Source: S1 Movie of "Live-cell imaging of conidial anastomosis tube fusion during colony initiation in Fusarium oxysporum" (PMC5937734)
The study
The authors grow microconidia (small asexual spores) of the plant pathogenic fungus Fusarium oxysporum f. sp. lycopersici in liquid media in glass-bottomed chambers. They film the young germlings to test how culture conditions affect germination, attachment to the glass and cell fusion. Two kinds of outgrowth are considered: germ tubes, and conidial anastomosis tubes (CATs), short protrusions through which cells can fuse.

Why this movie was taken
It shows the 1% potato dextrose broth (PDB) condition with no added salt or other supplement, for comparison with supplemented broth. The strain is presumably wild-type 4287, the default in the paper. Spores were incubated for 12 h at 25°C before filming. Single panel, transmitted light (appears to be DIC; the caption does not say), no fluorescent marker. One image per second for 60 s, played at 7 frames/s; elapsed seconds are printed top left. Scale bar 10 µm.

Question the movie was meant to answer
In this medium, what have the spores formed, how do the spores and germlings behave relative to the glass over one minute, and what is the relation between neighbouring cells?

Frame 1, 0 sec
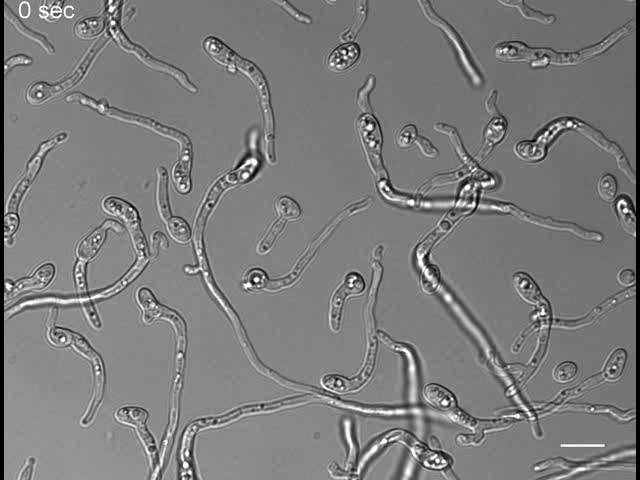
Most of these microconidia have broken dormancy and become germlings. After 12 h in dilute broth, the majority carry a germ tube, many of them several spore lengths long and a few over 50 µm, while a few oval spores remain without a visible outgrowth. A germ tube extends at its tip, where secretory vesicles deliver membrane and wall material, and turgor pushes the softer apex outward. Several spores have tubes from both ends, and the rounded, refractile bodies in spores and tubes are probably vacuoles and lipid droplets, reserves that are typically mobilised during germination.

Fungal germlings can also make CATs, short, thin protrusions that in other fungi home toward a partner, adhere and fuse, joining two cytoplasms into one network. Small pegs project from some tubes here, but shape alone does not make them CATs. Many germlings cross, and one tube's end meets a neighbour's flank; a still image cannot separate overlap or touching from fusion.

Attachment to the glass matters because partners that drift cannot easily keep contact. Several tubes pass from sharp to blurred along their length, so they rise out of the focal plane rather than lying flat. The coming minute tests whether these cells are anchored, being far too short for much growth.

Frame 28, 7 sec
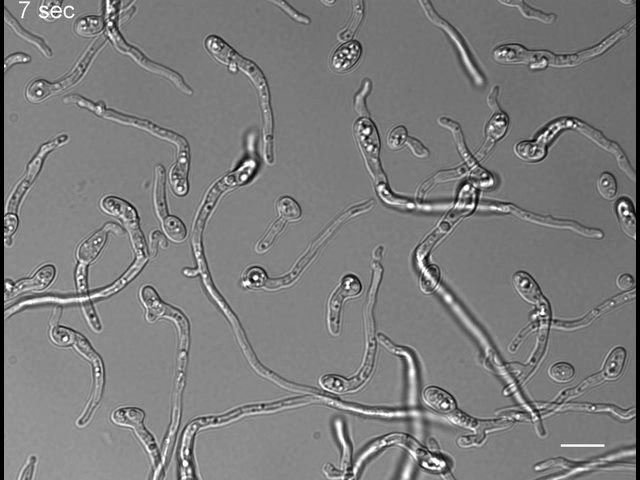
Many of these germlings are loose on the glass: within seven seconds, several shift or swivel as whole cells while their tubes keep the same shape. The short germling beside the two-tubed spore slides about 2 µm, spore and tube together, and other germlings and an ungerminated spore move a micron or less. Size does not guarantee a hold: most long tubes shift well under a micron, but the two-tubed spore, itself a long germling, moves bodily by just over 1 µm. Because neighbours go in different directions, this is not stage drift alone. Thermal jostling and weak currents in the broth probably push cells that lack firm adhesion. Where long tubes are steadier, their greater drag and their crossings with other tubes could hold them as well as glue would.

No tip lengthens detectably, as expected over so short a time. At the central tangle, a thin-tubed spore and the adjacent upright tube shift about a micron together while the long tube crossing beneath slips about half a micron the other way. That suggests entanglement or contact within the group, and mere overlap with the long tube, but does not demonstrate fusion.

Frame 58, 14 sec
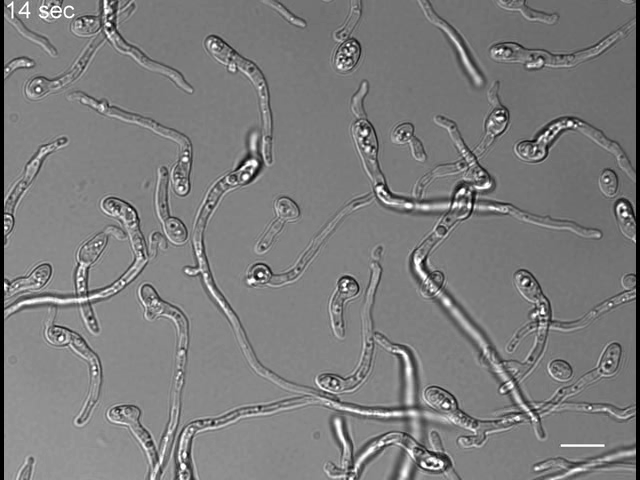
Weakly held germlings keep drifting and pivoting as rigid bodies rather than extending. The short germling beside the two-tubed spore has turned by roughly 20°, its spore and tube moving together. The curved germling below swings its tube about 1.5 µm while its spore moves less than 1 µm, suggesting a contact point near the spore, though not necessarily firm adhesion. The long tubes are not fixed either: the bend of the long bent tube shifts about 1.2 µm. Jostling and weak flow remain the likely cause.

Drift also changes who meets whom. The round-spored germling shifts bodily by a little over 1 µm, bringing its tube tip to the bend of the two-tubed spore's tube, which itself has drifted toward it. The whole cells moved, so this encounter is not evidence of chemotropic homing, nor of adhesion or fusion.

The oval spore overlapping the bent tube moves partly independently of it, so they are probably only superimposed. In the tangle, the thin-tubed spore and upright tube now shift in different directions by about a micron, weakening my earlier suggestion that they move as a linked unit.

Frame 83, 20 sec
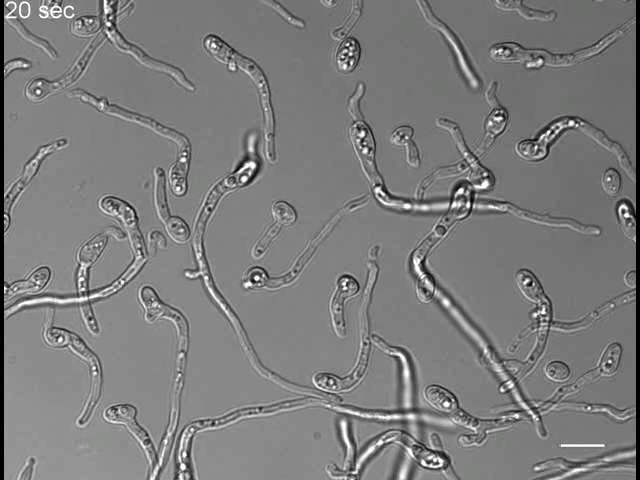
The ungerminated oval spore over the bent tube gives the clearest sign yet of a cell that is not anchored: it drifts about 2 µm and rocks, tipping flatter and then turning more upright, while the tube beneath it stays in place. This back-and-forth turning fits Brownian jostling, perhaps with weak flow, and supports superposition rather than attachment between the two.

Short germlings also keep moving as rigid bodies. The one beside the two-tubed spore swings its tube by roughly 15° while its spore hardly moves, so its pivot is now near the spore. No tube visibly lengthens.

In the centre, the germling with an upright tube and the raised tube ending at its flank shift the same way by somewhat under 1 µm, keeping their spacing. They may be touching or adhering, but nearby cells drift similarly, so shared flow would also explain this. No cytoplasmic bridge or organelle transfer is visible, so fusion remains undemonstrated.

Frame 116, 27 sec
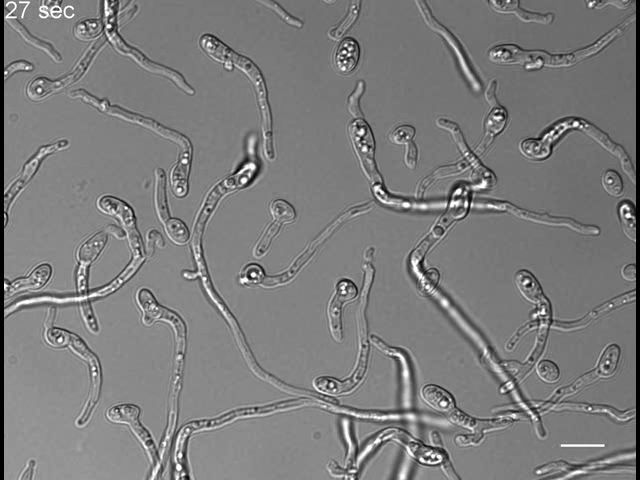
The loose cells keep wandering without growing, and those without tubes still move most. The free round spore near the forked germlings drifts steadily about 2 µm toward them, while the oval spore over the bent tube moves about 2 µm the other way and swings its long axis past upright to lean in the opposite direction. The tube beneath it shifts slightly in the opposite sense, so the two are almost certainly not bonded. Such independent paths point to thermal motion on top of any weak current. The free spore's approach to its neighbours is a chance encounter, since this spore has no visible outgrowth to steer with.

The round-spored germling pivots, and its tube tip slides nearly 2 µm along the two-tubed germling's bend to a new point of contact. A fused or firmly bonded tip could not slip like this, so that meeting is still only touch or near-touch.

The central upright tube leans sideways by about 1 µm at its tip while its spore shifts less, in another direction. The raised tube ending on its flank follows by only a few tenths of a micron, remaining close to it. That is compatible with contact, but no open pore is visible. No tube lengthens detectably.

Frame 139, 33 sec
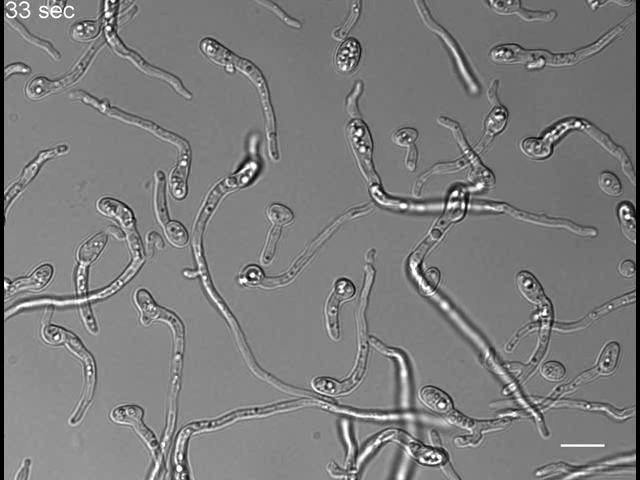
The germlings continue to drift and swivel passively, and tube-bearing cells now move as much as ungerminated spores. That qualifies my last note, where spores without tubes moved most. The largest swing is in the short germling with the T-shaped spore end, whose tube tip sweeps over 2 µm as the cell turns about 15° and its spore shifts about 1 µm. The curved germling with the thin upward outgrowth shifts sideways by about 1 to 2 µm, its tube tip more than its spore. The swollen-spored germling below it moves nearly 1 µm the opposite way, so no single current carries them.

The free round spore retreats about 1 µm from the neighbouring descending tube, and the oval spore over the bent tube almost pauses. The short germling beside the two-tubed spore turns only about 5° and shifts bodily by well under 1 µm. Such uneven steps suit thermal jostling of weakly held cells.

In the centre, the raised tube's end stays against the upright tube's flank. This persistent contact is compatible with adhesion, but both cells barely move, so it is hardly tested. No growth or fusion is visible.

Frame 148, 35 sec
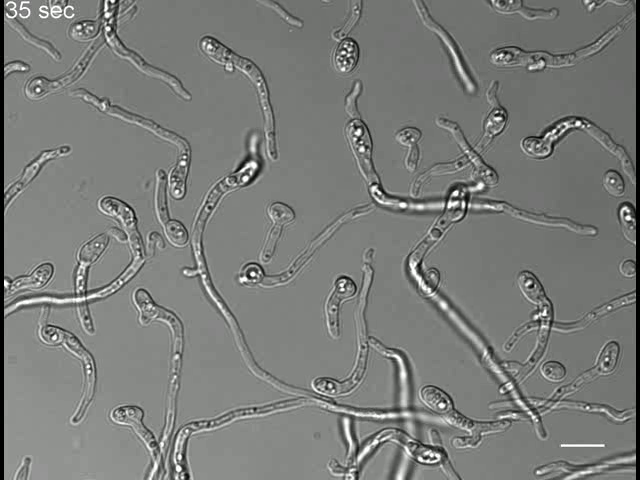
Little changes in these two seconds: the germlings keep jostling passively, in steps mostly under 1 µm, and no tube lengthens. The far end of the long bent tube swings sideways by roughly half a micron while its bend and the oval spore over it hardly move, so this germling is probably held nearer its spore and free toward its tip. The tip of the descending tube that crosses it shifts a similar amount the same way. The two could be touching, but shared local flow would look alike, and one small step cannot distinguish these.

Elsewhere, the small round-spored germling and the ungerminated spore to its right each drift a little under 1 µm, again showing weak anchorage. In the centre, the raised tube still ends on the upright tube's flank, with no visible opening between them, so contact remains possible and fusion undemonstrated.

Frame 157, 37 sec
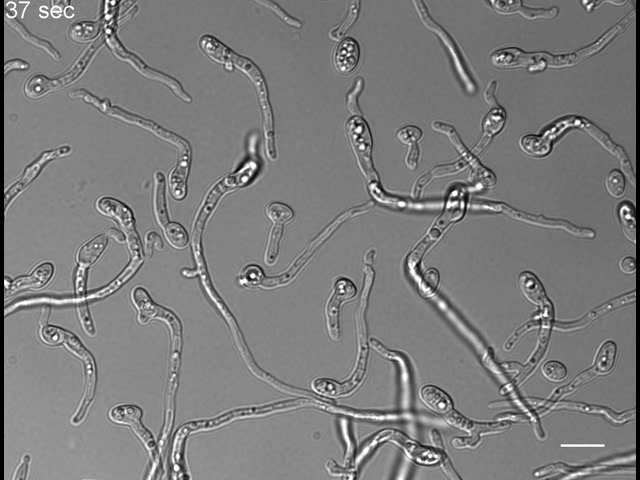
The germlings stay loosely held and keep pivoting as rigid bodies, with no measurable tip growth. The clearest move comes from the germling whose tube crosses its neighbour's. Its tube tip swings by about 1.5 µm, mostly in the first second, while its spore shifts only about half a micron, so it is probably restrained nearer the spore end. The tube it crosses hardly moves, so the two slide past each other and are most likely superimposed, not fused.

The free end of the nearby two-tubed germling's horizontal tube also shifts by well under 1 µm, and the ungerminated spores near the edge each move less than 1 µm in different directions. Thermal jostling with weak local flow still explains this.

In the centre, the raised tube's end is displaced slightly along the upright tube's flank and seems to keep its own rounded outline. If so, this is end-to-side contact or close proximity, with no sign of a shared opening, although the shift is near the limit of detection.

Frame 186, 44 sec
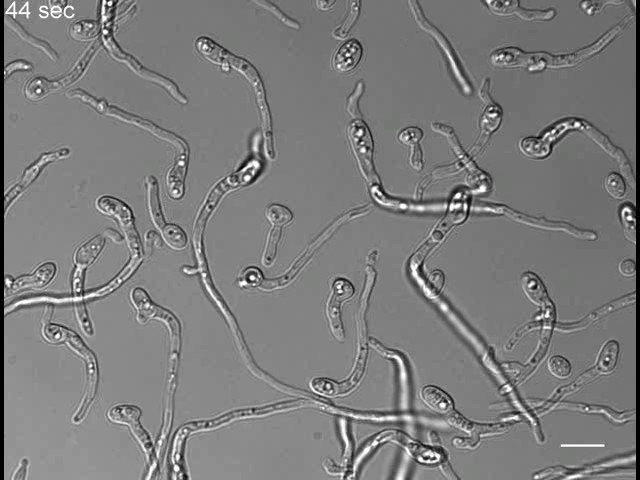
The germlings remain weakly held and keep swivelling as whole cells, with no tip growth. The short germling beside the two-tubed spore swings its tube a little over 1 µm, turning back by about 7°, while its spore moves about half a micron, so any hold at the spore end is loose. The ungerminated oval spore near the top, which had stood nearly upright, tips over by about 20°, and the free round spore drifts about 1.5 µm away from the descending tube, reversing its earlier approach. Thermal jostling plus weak flow still fits these separate paths.

One long germling moves its spore end by about 1 µm while its tube tip stays nearly still. The neighbouring raised spore shifts toward that tip, narrowing the gap. Passive motion can thus bring cells together without homing.

In the centre, the upright tube's tip and its spore each shift about half a micron in opposite directions, so the cell pivots slightly, yet the raised tube's end stays at its flank. Contact is plausible, but movement at the junction is slight and tests it little, and fusion remains undemonstrated.

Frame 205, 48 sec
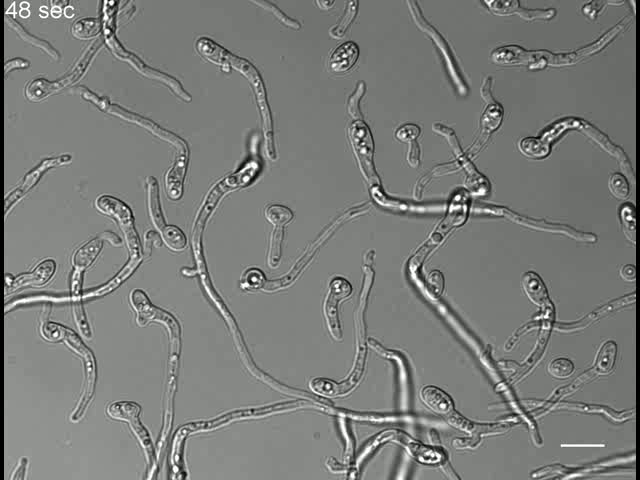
These germlings are still loose and still not lengthening; their tubes swing as stiff levers, probably pushed by thermal motion and weak flow. The short germling with a T-shaped spore end swings its tube tip by 1 to 1.5 µm about a nearly still spore. The one beside the two-tubed spore instead shifts bodily by just under 1 µm, spore and tube together, so nothing tethers its spore end firmly.

The ungerminated oval spore over the bent tube rocks back toward upright with little net travel, again independent of the tube. The bent tube's far end and the descending tube crossing it move the same way, each by about 1 µm. Contact or shared flow could explain that.

In the centre, the upright tube's tip shifts about half a micron while the raised tube's end stays at its flank, where movement is slight. Contact remains plausible, but no cytoplasmic opening is visible.

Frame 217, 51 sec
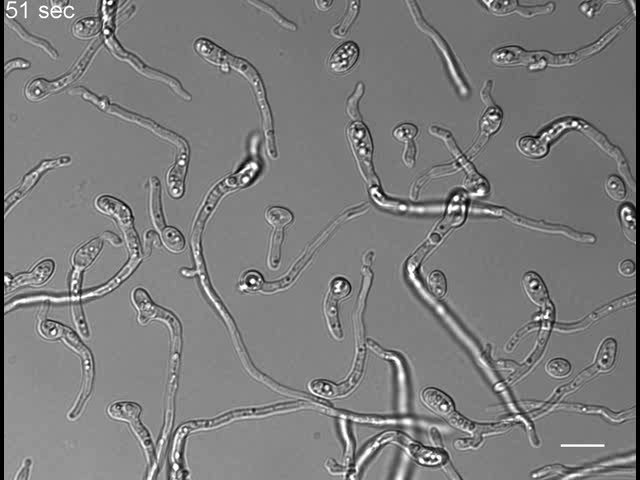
The germlings still jostle without growing, but several neighbours now step the same way, which points a little more to weak local flow acting on poorly anchored cells. One of the two crossing germlings swings its tube end by nearly 1 µm while its spore hardly moves; the other shifts by somewhat over half a micron, spore included. The short germling beside the two-tubed spore and two ungerminated spores step a broadly similar way by about 1 µm or less. Since the crossing tubes slid past each other earlier, shared flow explains this better than a bond.

The ungerminated oval spore over the bent tube moves the opposite way by roughly half a micron and turns more upright. It slips off the tube's flank, further evidence against attachment, and current alone cannot account for it.

The round-spored germling shifts its spore by about half a micron, yet its tube end stays at the two-tubed germling's bend. That is compatible with contact, though the tip's earlier slide along this bend argues against a firm bond. The central end-to-side pair barely moves, so its bond goes untested, and fusion remains undemonstrated.

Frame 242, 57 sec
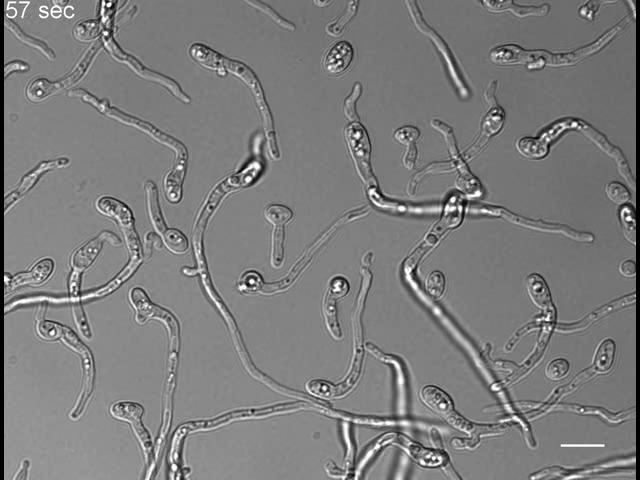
The germlings still turn as rigid bodies, now in opposite senses, so the shared flow I favoured at 51 sec cannot be the whole explanation. The long curved germling near the top swings its spore about 1.5 µm while its tube tip shifts less and the other way sideways, so the cell rotates by about 4°. Such rotation suggests thermal jostling of a cell with little hold on the glass. Two ungerminated spores also drift a little over 1 µm in different directions.

The crossing germlings move most, with ends displaced by about 1.5 µm, and both turn the same way. Contact or local flow could couple them, but their earlier sliding still argues against fusion.

In the centre, the raised tube's end stays close to the upright tube's flank but slips along it by roughly half a micron, toward that cell's spore, which fits loose touching better than a fused joint. The round-spored germling's tube also remains at its neighbour's bend. Neither junction shows a shared opening. No tube measurably lengthens, so nearly a minute has shown weak anchorage with contacts but no demonstrable fusion.

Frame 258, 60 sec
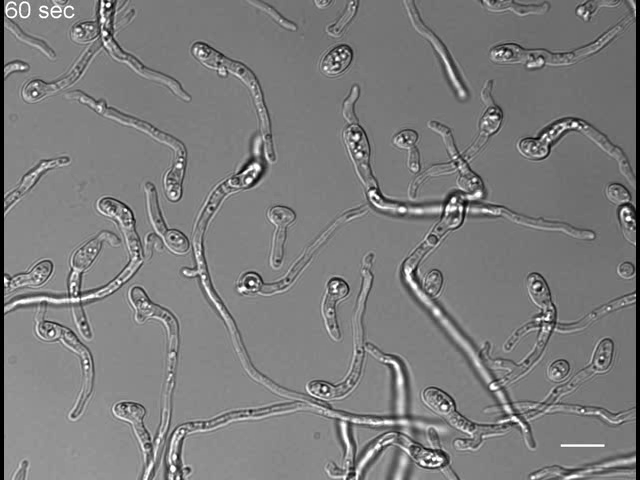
The germlings end the minute as they began it, with tubes of unchanged form and little hold on the glass. In these last three seconds they again turn as rigid bodies. The short germling beside the two-tubed spore shifts both spore and tube tip by about 1 µm while rotating, so no fixed tether holds its spore. The long curved germling near the top swings its tube end by over 1 µm while its spore moves about half as far, and the ungerminated oval spore beside it tilts flatter.

The crossing germlings again rotate the same way, but their earlier sliding still favours overlap. The central end-to-side pair and the round-spored germling's tube at its neighbour's bend keep their positions. Light adhesion remains possible there, but both contacts slipped earlier in the minute, and neither junction shows an opening or passing organelles.

In this medium, then, spores have made mainly germ tubes and cells meet often, but loose partners could easily be separated. CAT identity and fusion remain unproven; a cytoplasmic or nuclear marker crossing a junction would be the test.

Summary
By 0 sec, after 12 h in dilute broth, most microconidia had become germlings. A germ tube grows at its tip, where vesicles deliver wall and membrane while turgor stretches the softer apex. No tube measurably lengthened in 60 s, which is too short for much growth. The movement seen was passive: whole cells drifted, pivoted and rocked, their tubes keeping shape. The short germling beside the two-tubed spore swung by 20 sec and was still turning at 60 sec. Most cells drifted the same general way, typically by about 2 µm over the minute, but by unequal amounts, and some went the opposite way. A weak current plus thermal jostling probably explains this better than stage drift.

Long germlings were not spared: the long bent tube shifted over 4 µm at its bend, leaving the oval spore, superimposed at 0 sec, beside it by 60 sec. The round-spored germling's tube reached its neighbour's bend by about 14 sec and remained there, but its tip slid nearly 2 µm along the bend between 20 and 27 sec.

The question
Largely answered for attachment, partly for fusion. The spores have formed mainly germ tubes; a few remain ungerminated. Short pegs and hooks occur, but none can be identified as a CAT by shape (0 sec). In later work on this species, 1% PDB alone gave only germ tubes, and nitrate was required for CAT fusion (PMC8780837). Weak attachment to the glass is shown clearly: comparing 0, 20, 35, 48 and 60 sec, many germlings and spores shift or rotate by one to several micrometres. In the companion movie with 25 mM sodium nitrate, nearly all germlings and the spores checked stay within measurement error for the same minute, so looseness belongs to this condition, not to the microscope. The frames do not exclude adhesion in the steadier cells here. Neighbours often overlap or touch. Crossing tubes slid past each other (35–37 sec), and a spore left its tube (0 versus 60 sec), so these pairs are unjoined. Two contacts persist, but both slip and neither shows fusion.

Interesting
First, the central end-to-side pair travelled roughly 3–4 µm together between 0 and 60 sec, while the raised tube's end slipped about 1 µm along its partner's flank. Nearby cells drifted similarly, so shared flow with loose touching is the simpler reading; a light adhesion is possible, and my confidence is low. Gentle flow or optical tweezers could test the bond; a cytoplasmic marker in one partner could test continuity.

Second, a thin, curled outgrowth arises from the arching germling and lies near another germling's spore. It is narrower than the germ tubes, so it might be a CAT or merely a thin branch; the medium makes a branch more likely. I am sure of its form, not its identity. Hours-long imaging, with and without a fusion-deficient mutant, would show whether it homes and fuses.

Third, refractile bodies crowd some spores, including one still ungerminated near the top, but are sparse in others. Cells may differ in lipid reserves or vacuoles; the difference is clear, its meaning a guess. Lipid and vacuole dyes, followed through germination, would test it.

